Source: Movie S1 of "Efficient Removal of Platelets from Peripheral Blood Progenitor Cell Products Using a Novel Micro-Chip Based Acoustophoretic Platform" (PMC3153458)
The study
The authors run human PBPC apheresis samples, from mobilised patients and healthy donors, through a silicon-and-glass microchip with an ultrasonic standing wave across the channel, and test how the sound field affects the distribution of leukocytes (5–20 µm) and platelets (2–4 µm) between the outlets, and the cells' condition.

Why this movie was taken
It shows the chip in operation at the outlet trifurcation, where one separation channel (380 µm wide) divides into a central outlet and two side branches. Upstream, sample diluted 1:5 in PBS enters along both sides and wash buffer enters in the centre. A piezoelectric transducer at 2 MHz sets up a half-wavelength standing wave with its pressure node at mid-channel. Stated flow is 20 µl/min through each exit branch. Single microscope view; no fluorescent marker is described, so colours do not report a label. Donor, frame interval and scale bar are not given.

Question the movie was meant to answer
How are leukocytes and platelets positioned across the channel, and through which outlets do they leave?

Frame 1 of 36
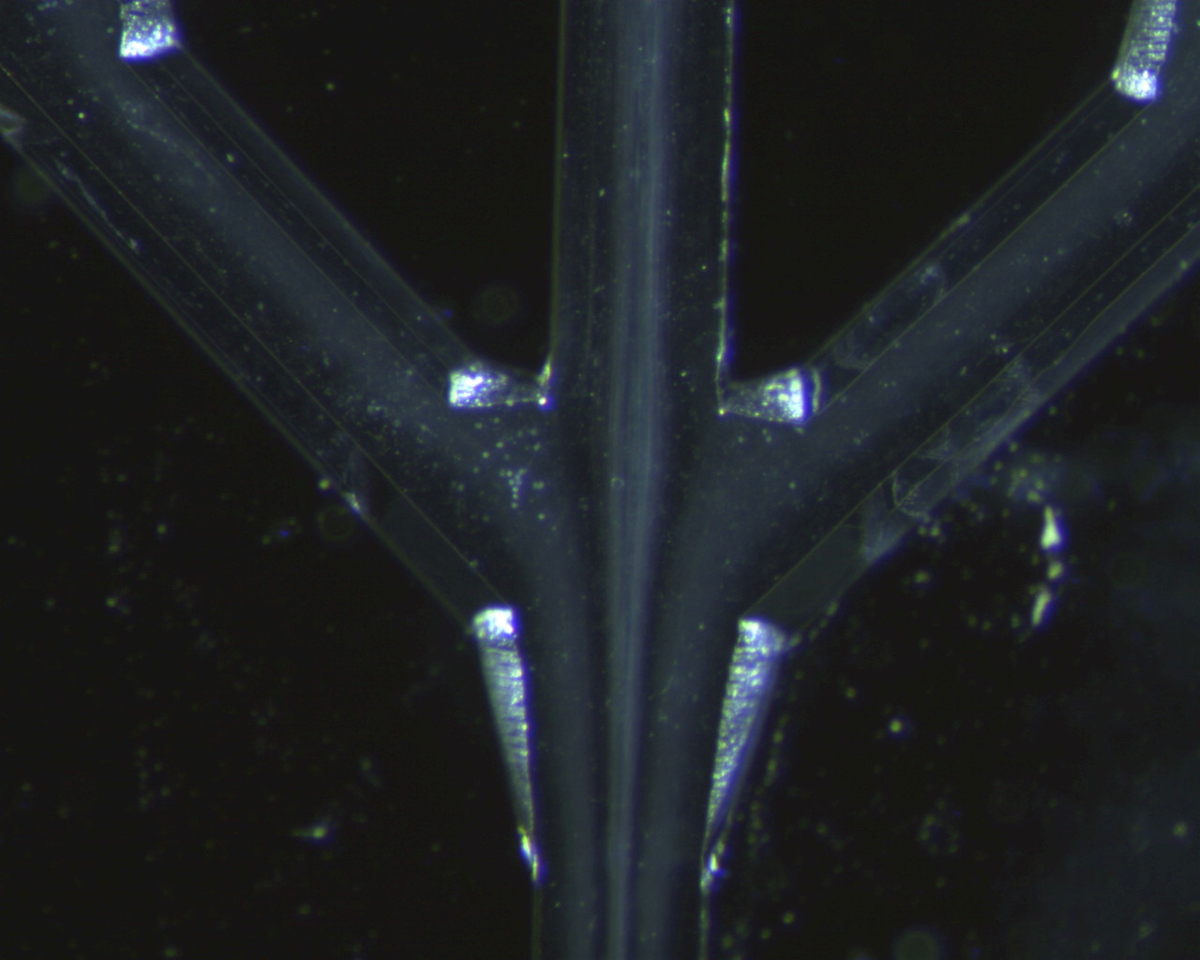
Human leukocytes and platelets from an apheresis product are being carried in laminar flow towards the three outlets, and the sound field appears to be sorting them already. The sample entered along both sides and cell-free buffer in the middle, so without sound the cells should stay lateral and leave through the side branches. Blood cells are denser and stiffer than PBS, so a half-wave field pushes them towards the mid-channel pressure node. That force scales with cell volume while drag scales with radius, so migration speed rises roughly with the square of diameter: a 10 µm leukocyte should move about ten times faster than a 3 µm platelet.

The frame fits this. A narrow, light-scattering stream, probably leukocytes with any residual red cells, runs along the midline into the central outlet. Two broader, fainter streams, probably platelet-rich, bend into the side branches, with darker, cell-poor fluid between. These lateral streams do not touch the side walls: a cell-poor margin of roughly 60–75 µm lies outside each, so the platelets have probably been pushed part of the way inward too, although shading beside the walls could exaggerate it. Sorting would then be a race in which the slower cells must not get far enough. No label confirms these identities.

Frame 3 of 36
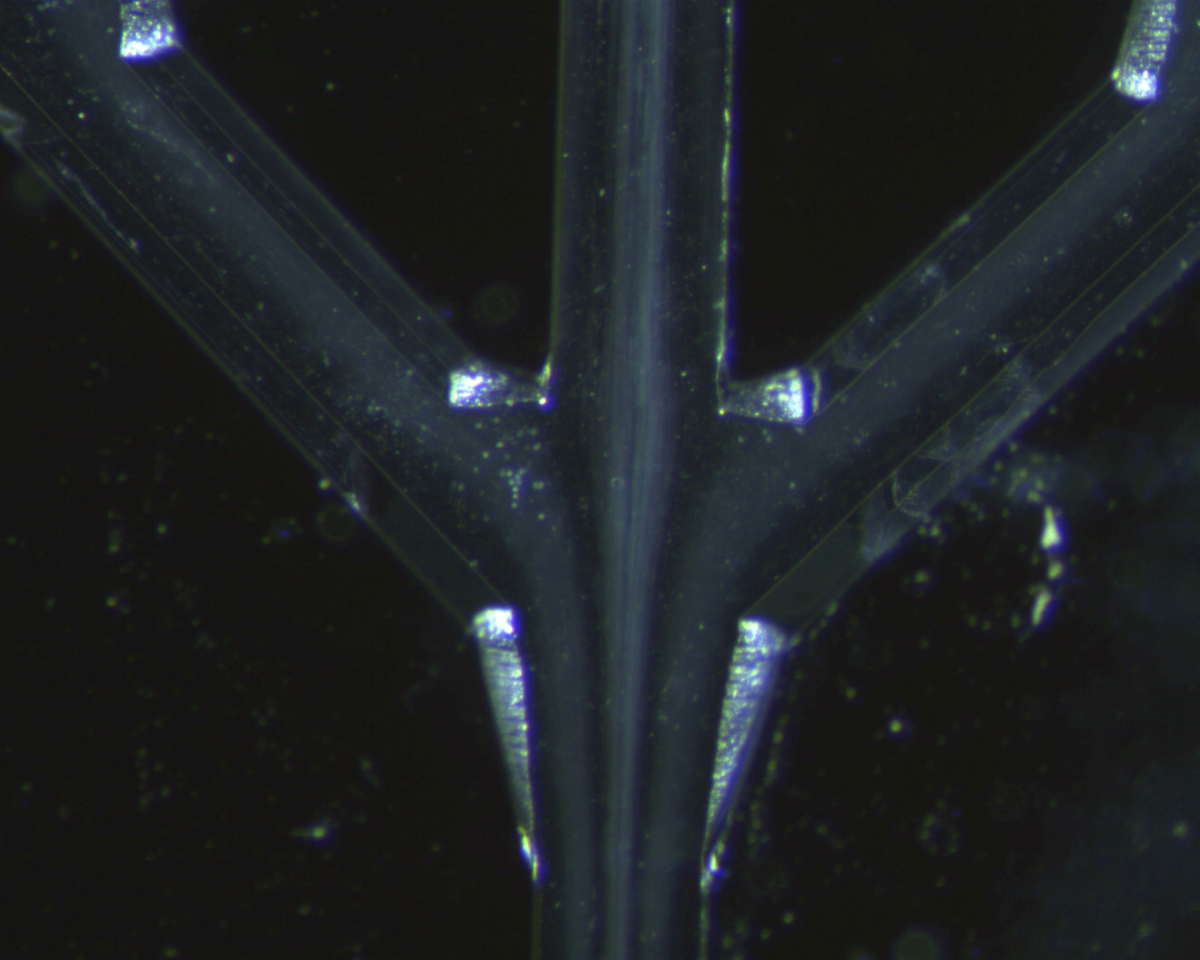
The partition holds: the cells focused at the pressure node still leave through the central outlet, and the fainter lateral streams, probably platelet-rich, still turn into the side branches. The gaps between them are not fully clean, however. Compared with the first frame, a faint smooth haze now runs along both side walls of the central outlet. It resembles the lateral streams and appears on both sides together, so a few cells from their inner edges, probably platelets, are probably being drawn into the central outlet. The midline stream also looks slightly broader at the junction, which is too small a change to suggest lost focusing.

The particles at the left branch entrance now look adherent rather than slow, because their pattern, including a small Y-shaped cluster, stays in place while the suspension flows past. Cells in the streams probably move too fast to be resolved and blur into bands, so the sharp dots are mostly stationary and should not be counted as cells leaving by that branch. Whether they are leukocytes, platelet aggregates or debris cannot be told without a label.

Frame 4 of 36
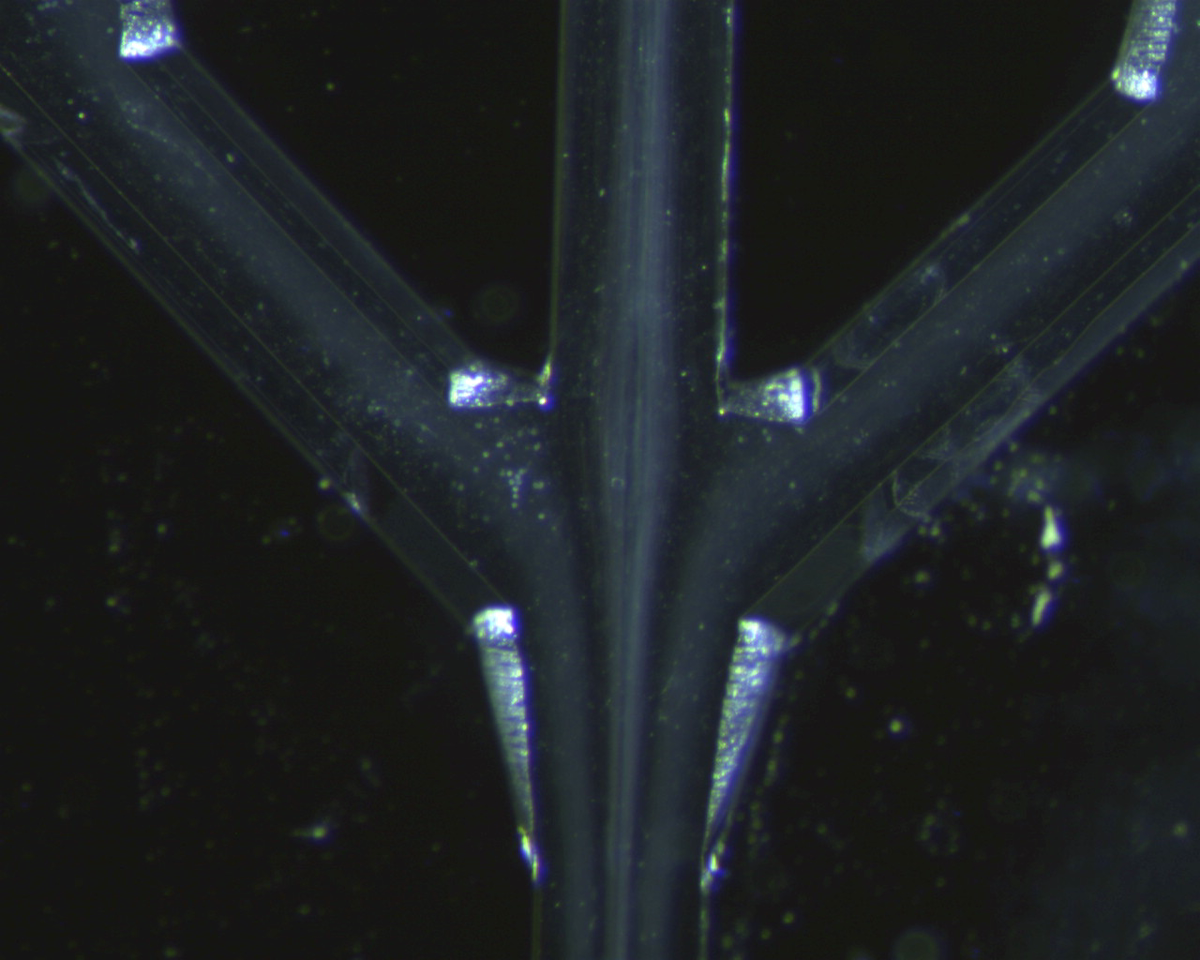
The sorting continues: the focused cells, probably mostly leukocytes, still leave through the central outlet, and the lateral streams, probably platelet-rich, still turn into the side branches. The haze along both walls of the central outlet has thinned again, so the entry of lateral cells looks brief. Two or so faint streaks now run through the cell-poor gap left of the midline and head for the central outlet; these are probably single stray cells.

The midline stream widens from about 45 µm upstream to about 150 µm at the junction. Most of that widening probably comes from the flow division: about two thirds of the fluid leaves sideways, so the remaining core slows and should spread roughly threefold in a central outlet about as wide as the main channel. The cells need not have left the node upstream.

The Y-shaped cluster has again not moved, which strengthens the case for adhesion.

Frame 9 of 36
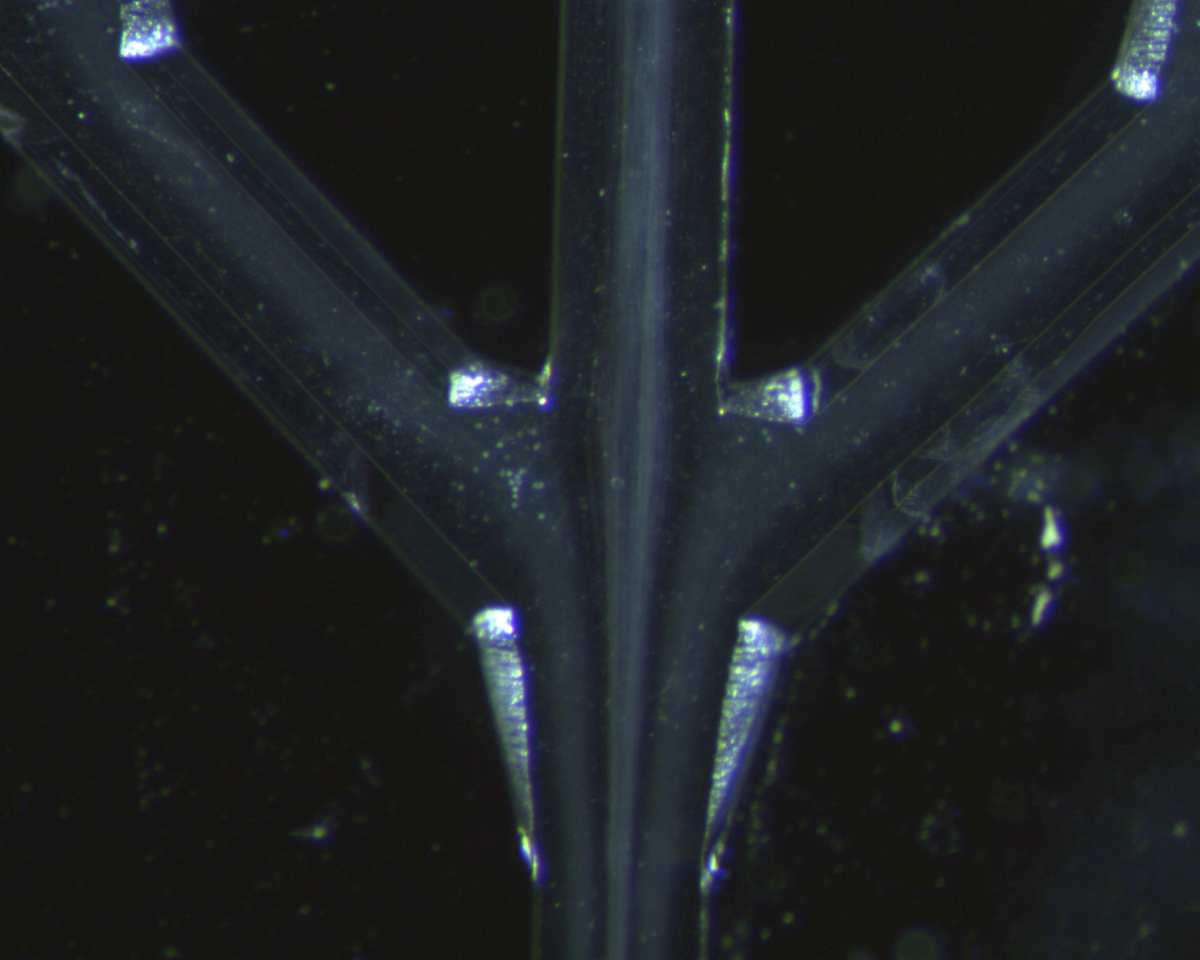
The separation continues: the focused cells, probably mostly leukocytes, leave along the midline into the central outlet, while the lateral streams, probably platelet-rich, turn into both side branches. The midline stream's edges and fine streaks waver, looking broader and then narrower without a lasting trend over this interval. Passing differences in cell number or small flow fluctuations probably explain this better than a changing sound field.

Because the buffer entered in the middle, the midline cells must have crossed into it upstream. The strips along the central outlet's walls are nearly clear of haze here, and the darker gaps show that few cells lie between the two groups. A few thin streaks do run in the left gap, so single stray cells still travel between them; they may be late-focusing small lymphocytes, red cells or large platelets. The gap fits a large difference in migration speed, but it does not prove purity.

The adherent particles at the left branch entrance keep their pattern with no obvious additions, so any further settling is too slow to detect here.

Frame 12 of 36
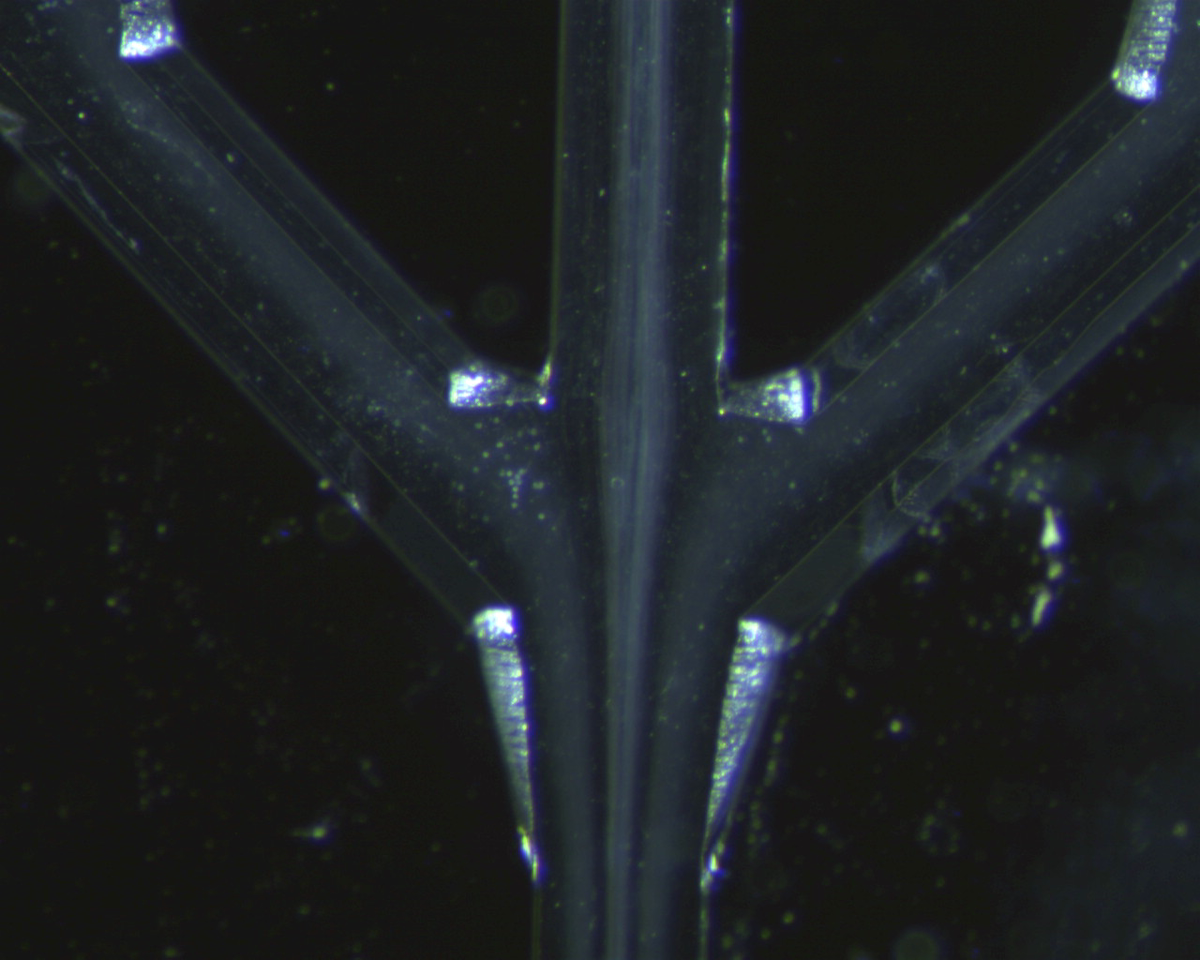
The separation continues, with another small carry-over. The focused cells, probably mostly leukocytes, still leave by the central outlet, and the lateral streams, probably platelet-rich, still enter both side branches. Over the last few frames a faint haze has returned along both walls of the central outlet, again on the two sides together, so the inner edges of the lateral streams are probably supplying a few platelets to the central outlet. The midline stream looks slightly fainter and more evenly streaked there, which probably reflects how many cells happen to be passing, since it stays narrow upstream and centred.

The adherent particles, including the Y-shaped cluster, again hold their places. They lie just in front of the blunt wall dividing the left and central outlets, where flow splits and should be slow, so low shear probably lets settled cells or aggregates remain there. The matching site on the right carries far fewer, so geometry alone is not enough; chance settling or local surface differences may also contribute. These particles do not visibly disturb the sorting.

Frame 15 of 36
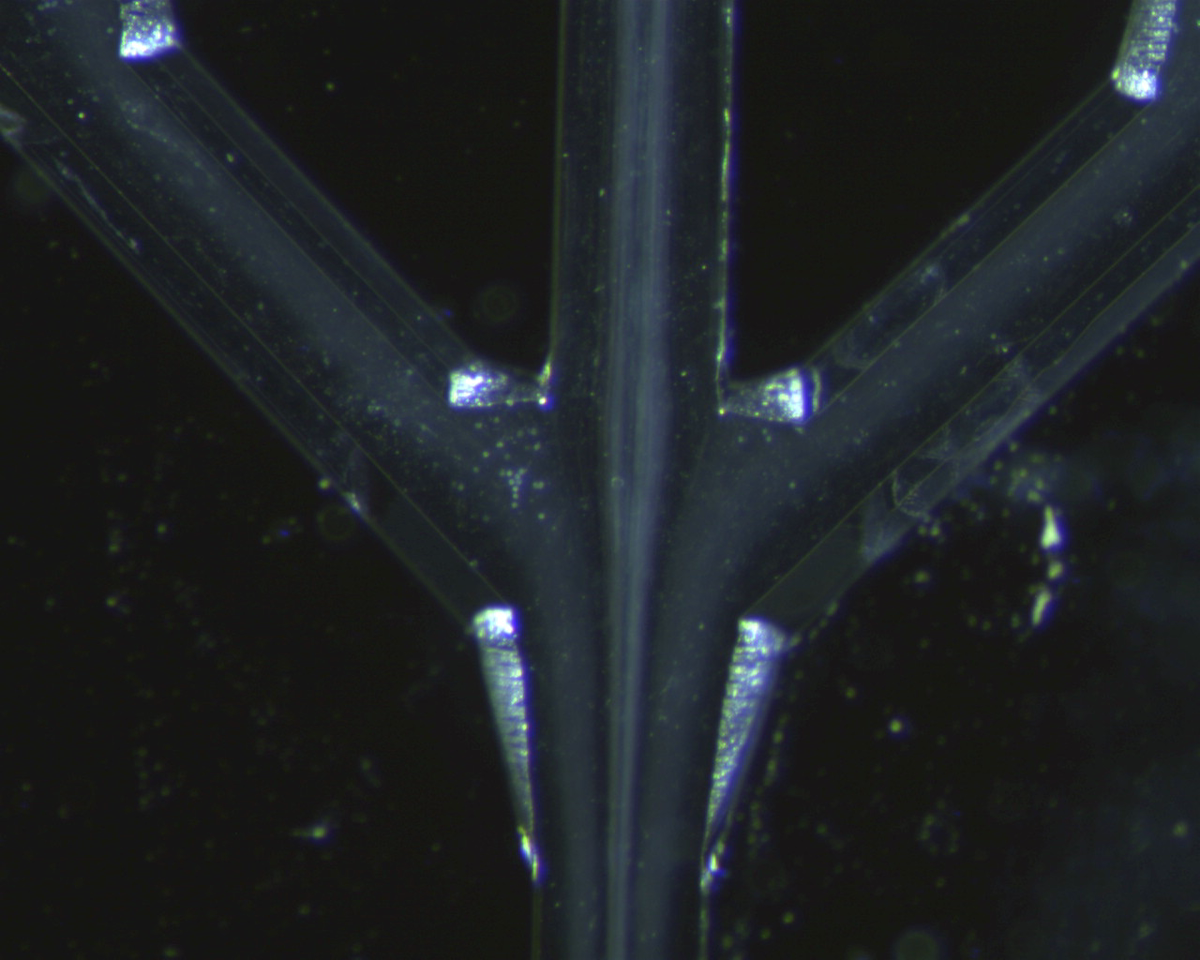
The sorting holds without visible change: the focused cells, probably mostly leukocytes, still leave through the central outlet, and the fainter lateral streams, probably platelet-rich, still enter both side branches. Fine streaks within the midline stream shift from frame to frame, but it stays centred and the cell-poor gaps stay open. Acoustic force and flow therefore appear to stay in balance as new cells arrive.

Scattered bright dots within the cell-poor fluid of the central outlet, and a small ring-shaped object beside the midline stream at the junction, also keep their positions. They are probably attached to the channel floor or lid, or lie on the chip's outer surface, so they should not be read as cells escaping the focused stream.

Judged against the 380 µm channel, the dots in the Y-shaped cluster look roughly 10–15 µm across. That suits leukocytes or small platelet aggregates better than single platelets, although blur and glare enlarge them.

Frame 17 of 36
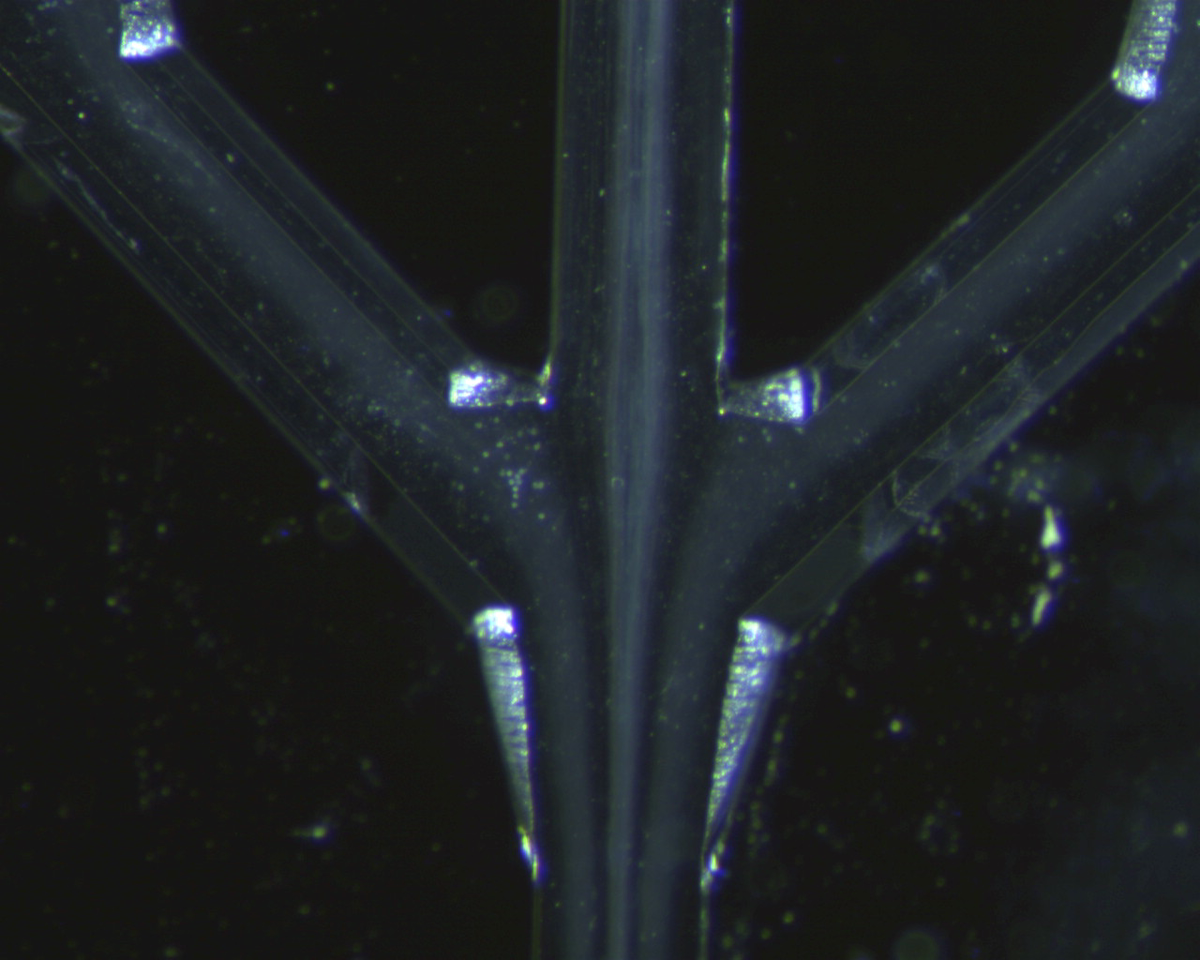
The focused cells, probably mostly leukocytes, still leave centrally, and the lateral streams, probably platelet-rich, still enter both side branches. The cell-poor gaps at the junction have cleared on both sides at once, while the walls of the central outlet just beyond still carry haze. A parcel of cleaner fluid therefore seems to be arriving behind a more cell-rich one. Because the midline stream is no narrower, this is probably a change in how many cells lie along the inner edges of the lateral streams and not tighter focusing.

Fine streaks in the midline stream change in strength yet stay nearly parallel through the split, as expected of laminar flow. At the stated flow rate and a channel depth of perhaps 150 µm (my guess), the Reynolds number would be only a few, so fluid layers should not mix by turbulence. Platelets also diffuse only about a micrometre or less in a second, which is negligible during passage. The position a cell reached upstream therefore largely sets its outlet.

The Y-shaped cluster and the ring-shaped object remain in place, again consistent with attachment.

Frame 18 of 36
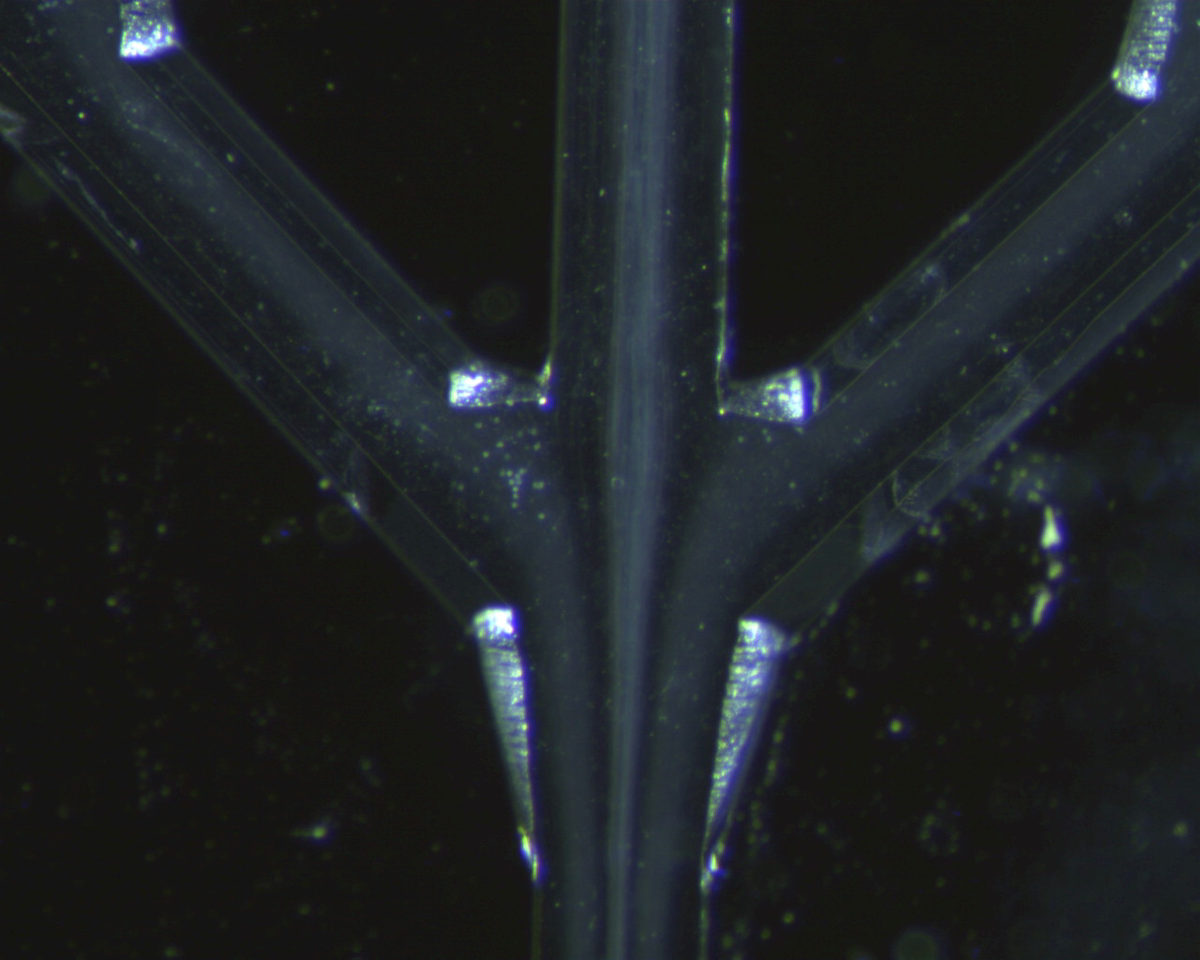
The cleaner fluid has now entered the central outlet, so its wall-side strips have dimmed on both sides together. The focused cells, probably mostly leukocytes, still leave centrally, and the lateral streams, probably platelet-rich, still enter both side branches. The change moved from the junction into the outlet within about one frame, as expected if cells are carried by the flow; a change in lighting would appear everywhere at once.

This places the flow division close to the inner edges of the lateral streams. When more cells lie along those edges, some follow the outlet's walls and leave centrally; when fewer do, the strips clear. The focused stream has a wide margin of buffer on each side, but the lateral cells, probably platelets, have little margin before they join the leukocytes. The two sides change together, which points to a shared cause such as a pulsing feed, a shifting flow split or varying acoustic force. The frames cannot separate these.

